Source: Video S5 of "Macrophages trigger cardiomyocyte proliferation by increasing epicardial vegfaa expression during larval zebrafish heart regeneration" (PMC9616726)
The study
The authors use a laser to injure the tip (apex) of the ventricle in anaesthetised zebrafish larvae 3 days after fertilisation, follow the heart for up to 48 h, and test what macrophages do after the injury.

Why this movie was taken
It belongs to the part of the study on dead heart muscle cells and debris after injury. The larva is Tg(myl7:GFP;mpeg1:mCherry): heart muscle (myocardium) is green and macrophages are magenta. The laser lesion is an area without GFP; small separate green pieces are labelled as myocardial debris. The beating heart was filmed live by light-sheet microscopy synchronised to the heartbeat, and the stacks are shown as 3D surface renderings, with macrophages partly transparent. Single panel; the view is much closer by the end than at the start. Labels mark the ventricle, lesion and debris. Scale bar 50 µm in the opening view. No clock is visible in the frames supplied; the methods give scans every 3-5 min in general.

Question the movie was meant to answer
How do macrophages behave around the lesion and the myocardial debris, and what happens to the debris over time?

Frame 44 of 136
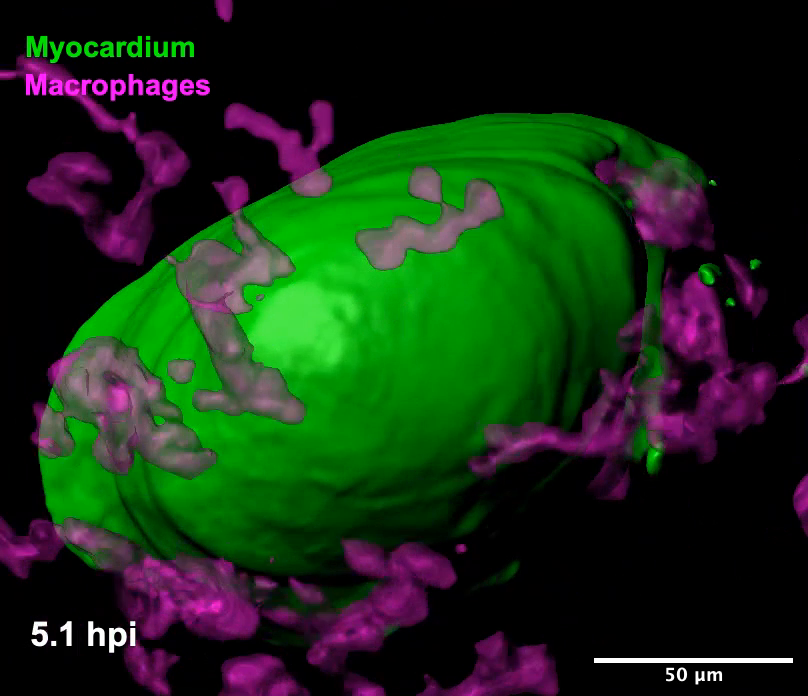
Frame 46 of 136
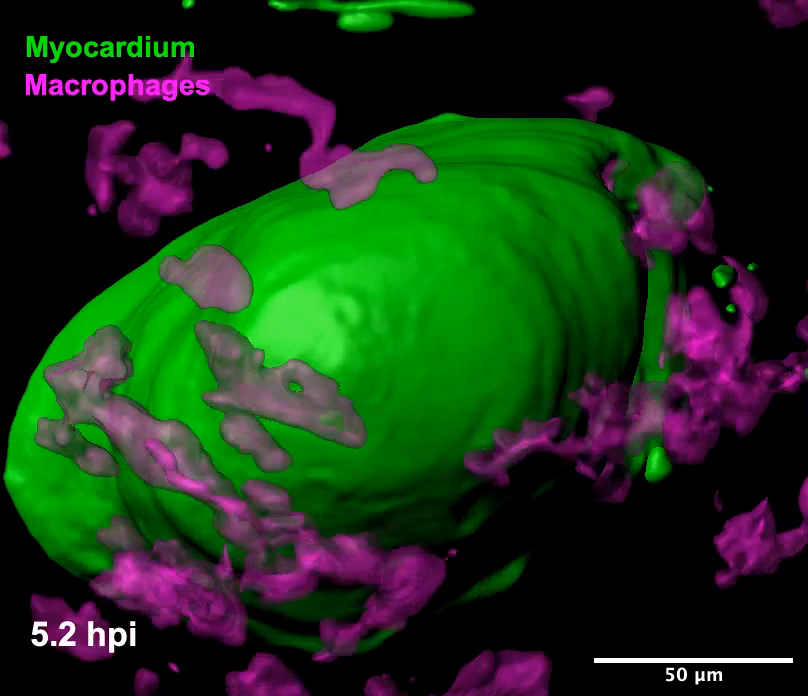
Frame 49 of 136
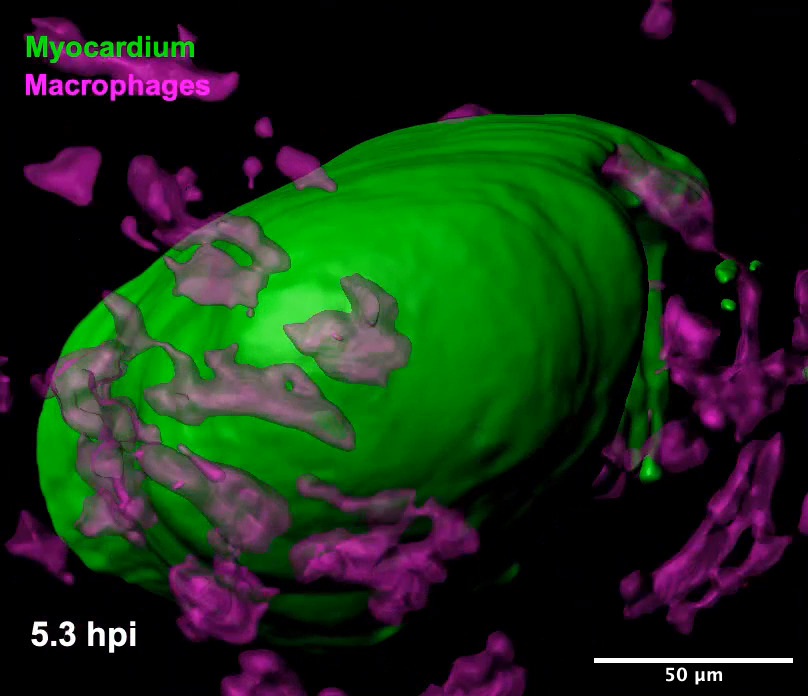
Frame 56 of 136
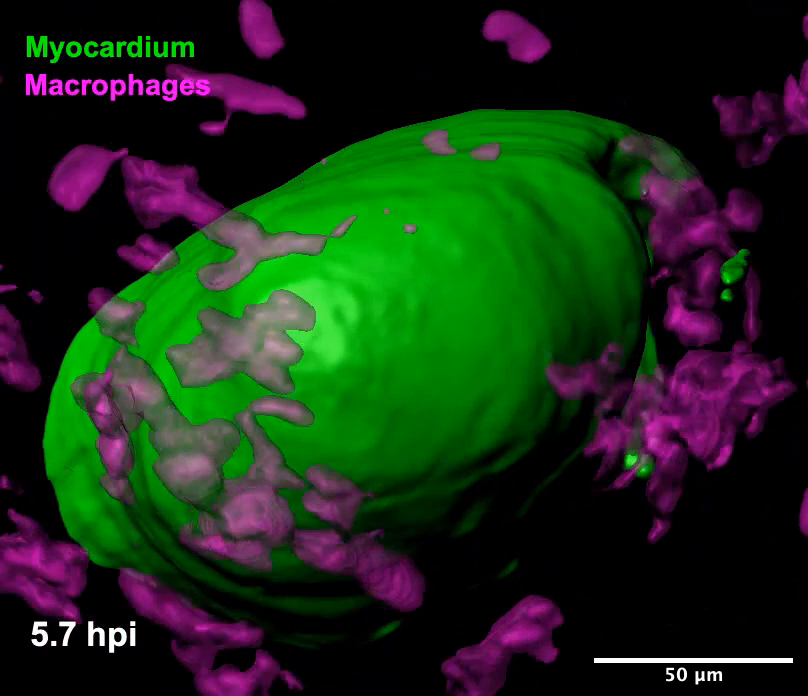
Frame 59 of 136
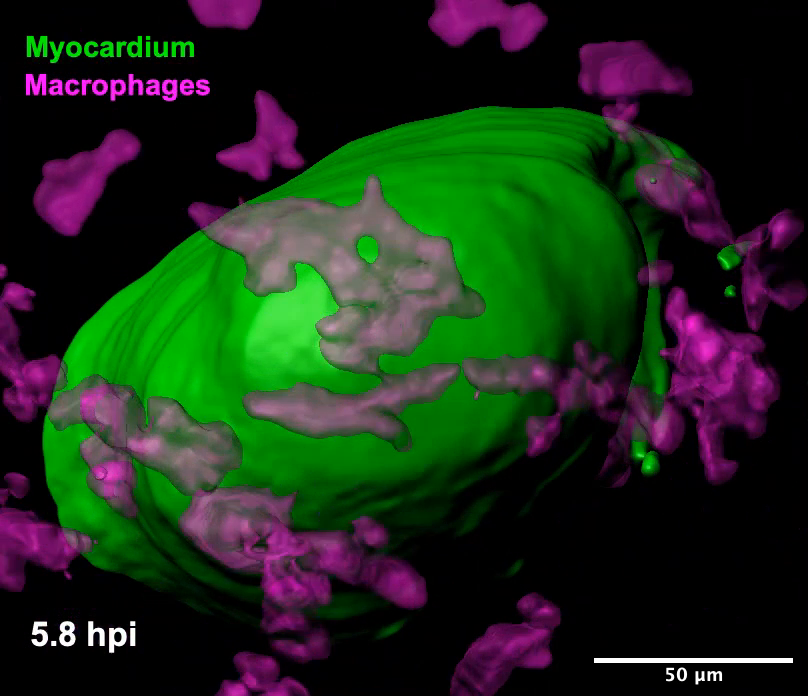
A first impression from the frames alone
'Free' debris stays parked near a beating heart for about three hours, so it is probably anchored. Seen: after two pieces join at about 4.7 h, the larger fragment stays within roughly 10 µm of the same place beyond the apex until about 7.7 h (my estimate from the contact sheets), while macrophages around it change completely. Established: the ventricle beats inside a fluid-filled pericardial cavity, so a loose particle of a few µm should be pushed about with each beat. Inference: it is probably held by something unlabelled, such as matrix or fibrin, the pericardial wall, an epicardial or endocardial remnant, or a stable cell process. Anchoring could explain the long delay before uptake better than a lack of macrophages, with detachment as the limiting step. The notes treated pericardial fluid movement as a likely cause of debris motion, and this stability argues against that.

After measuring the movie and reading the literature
Heart debris lingers beside a beating heart
In one injured larval zebrafish heart, a fragment of dead muscle about 5 µm wide was shifted about 27 µm while touching a macrophage and then stayed within about 11 µm of one spot for some three hours, as did two smaller pieces, so they were probably resting on or stuck to something rather than floating, although nothing shows what held them.

Does loose-looking dead muscle really stay in place beside a beating heart, and is it anchored? The decisive tests cannot be run here: the movie is one heartbeat-gated phase, a projected surface rendering, with no label for matrix, pericardium or other cells. Anchoring is therefore an inference.

The stability is real in this larva. The large piece was found in 61 of 61 frames from 4.8 to 7.8 h after injury, with a median step of 1.24 µm per scan and at most 11.2 µm from its median position; two smaller pieces, seen in 39 and 41 frames, stayed within 5 µm. That is 3 of 3 trackable pieces; a fourth lay at the picture edge. The measurement sees motion elsewhere: 26.7 µm just before, and steps up to 13 µm afterwards.

Several results go against a firm anchor. The large piece drifts 11 µm, its mean square displacement does not plateau, and it shifts about 8 µm relative to a small one. It had just been moved about 27 µm: it was nearly still with macrophages 9-13 µm away, then moved 2-5 µm per scan as one touched it in projection. While parked it lay within 0.5 µm of macrophage in 52 of 61 frames, against 48% for random spots, and from 6.7 h much of its rim was covered. So macrophages may hold it, or be slowly engulfing it.

Floating still seems unlikely. A free 5 µm particle in still water should wander about 7.8 µm per scan, and the observed spread is about 40 times too low (size and viscosity assumed). Smaller vesicles in this space are reported to move with the heart (PMC8384253). One small piece stayed put although macrophage was over 1 µm away in 31 of 41 frames, which argues for some other support. I put contact with an unlabelled surface at about 60% and macrophage holding at about 25%. That detachment limits uptake is untested.

In a second movie, 2 of 3 propidium-iodide-positive pieces stay put and one moves 6 µm. Three other movies have no free debris.

The paper does not report parking. Its Figure S2C shows 4:00-4:39 of this sequence as removal, yet the piece is still separate at 4:39 and I follow a matching piece for three more hours. The combined article file adds nothing on position. My limited searches found no report of parked debris. This remains one larva. Stacks at several heartbeat phases with a membrane or matrix label would decide it.

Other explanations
1. Held by macrophages (about 25%; stronger for A than for C). FOR: within 0.5 µm of macrophage in 52 of 61 frames against 48% at random spots; rim coverage at least 0.3 in 19 of 22 late frames; A moved when contact began; a thin process beside A in frames 37-58. AGAINST: A was nearly still in frames 22-24 with macrophage 9-13 µm away; C is more than 1 µm from macrophage in 31 of 41 frames. Projected contact need not be contact in depth, and dim processes fall below the rendering threshold.
2. Freely suspended but filmed at one heartbeat phase (about 5%). FOR: gating hides motion within a beat, and nearly reversible flow can return a particle to its place. AGAINST: diffusion over hours should carry it much farther, unless the fluid is about 40 times more viscous than water, which is not measured. Frame 83, rendered about 15% larger, was tried as a phase probe: A and B shift about 2 µm, but the apex edge does not measurably move, so it is inconclusive.
3. Settled on the wall by gravity with no adhesion: part of the best explanation. Sinking would take minutes (density assumed); the gravity direction in the view is unknown.
4. Inside an unlabelled cell (about 10%): untested.
5. Different pieces passing through: not favoured, since A is found in 61 of 61 frames with a maximum step of 3.8 µm.

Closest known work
Nearest: PMC8384253 (opened, keyword passages). Cardiomyocyte-derived vesicles in the 3 dpf zebrafish pericardial space move with the heartbeat; transfer to resident macrophages is shown in adult hearts. Same compartment and source tissue; differs in sub-micrometre size, no injury and particles that are mobile. Left as new: about 2-5 µm pieces of injured muscle that stay put for 2-3 h.
PMC9616726 (source, opened): same debris, reports uptake, not parking.
PMC4048602 (opened, keyword passages): proepicardial aggregates float in the pericardial cavity and attach to the heart; different cells, no injury.
PMC7604347 and PMC8601713 (opened, keyword passages): same injury model; no debris position in the passages returned.
PMC7262594 and PMC7612538 (search openings only): engulfment and corpse tracking in flies.

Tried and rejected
Riding with the ventricle: A's steps do not follow ventricle-edge shifts (r = -0.42 in x, 0.23 in y; a crude phase proxy). One rigid scaffold: step correlations of A with B and C are 0.34-0.49, and A shifts about 8 µm relative to C. Tight tether: no plateau for A. Frame 83 as phase probe: inconclusive. Fourth piece D: unusable, at the edge. Linking the parked piece to the internalised debris of the final zoom: not possible, since the tracker loses it after frame 100 and finds green objects again only at 109-110 and 114-115. Chance test for contact: went against my first wording, since A is near macrophage more often than random spots (52 of 61 against 48%; the random test uses an approximate disc).

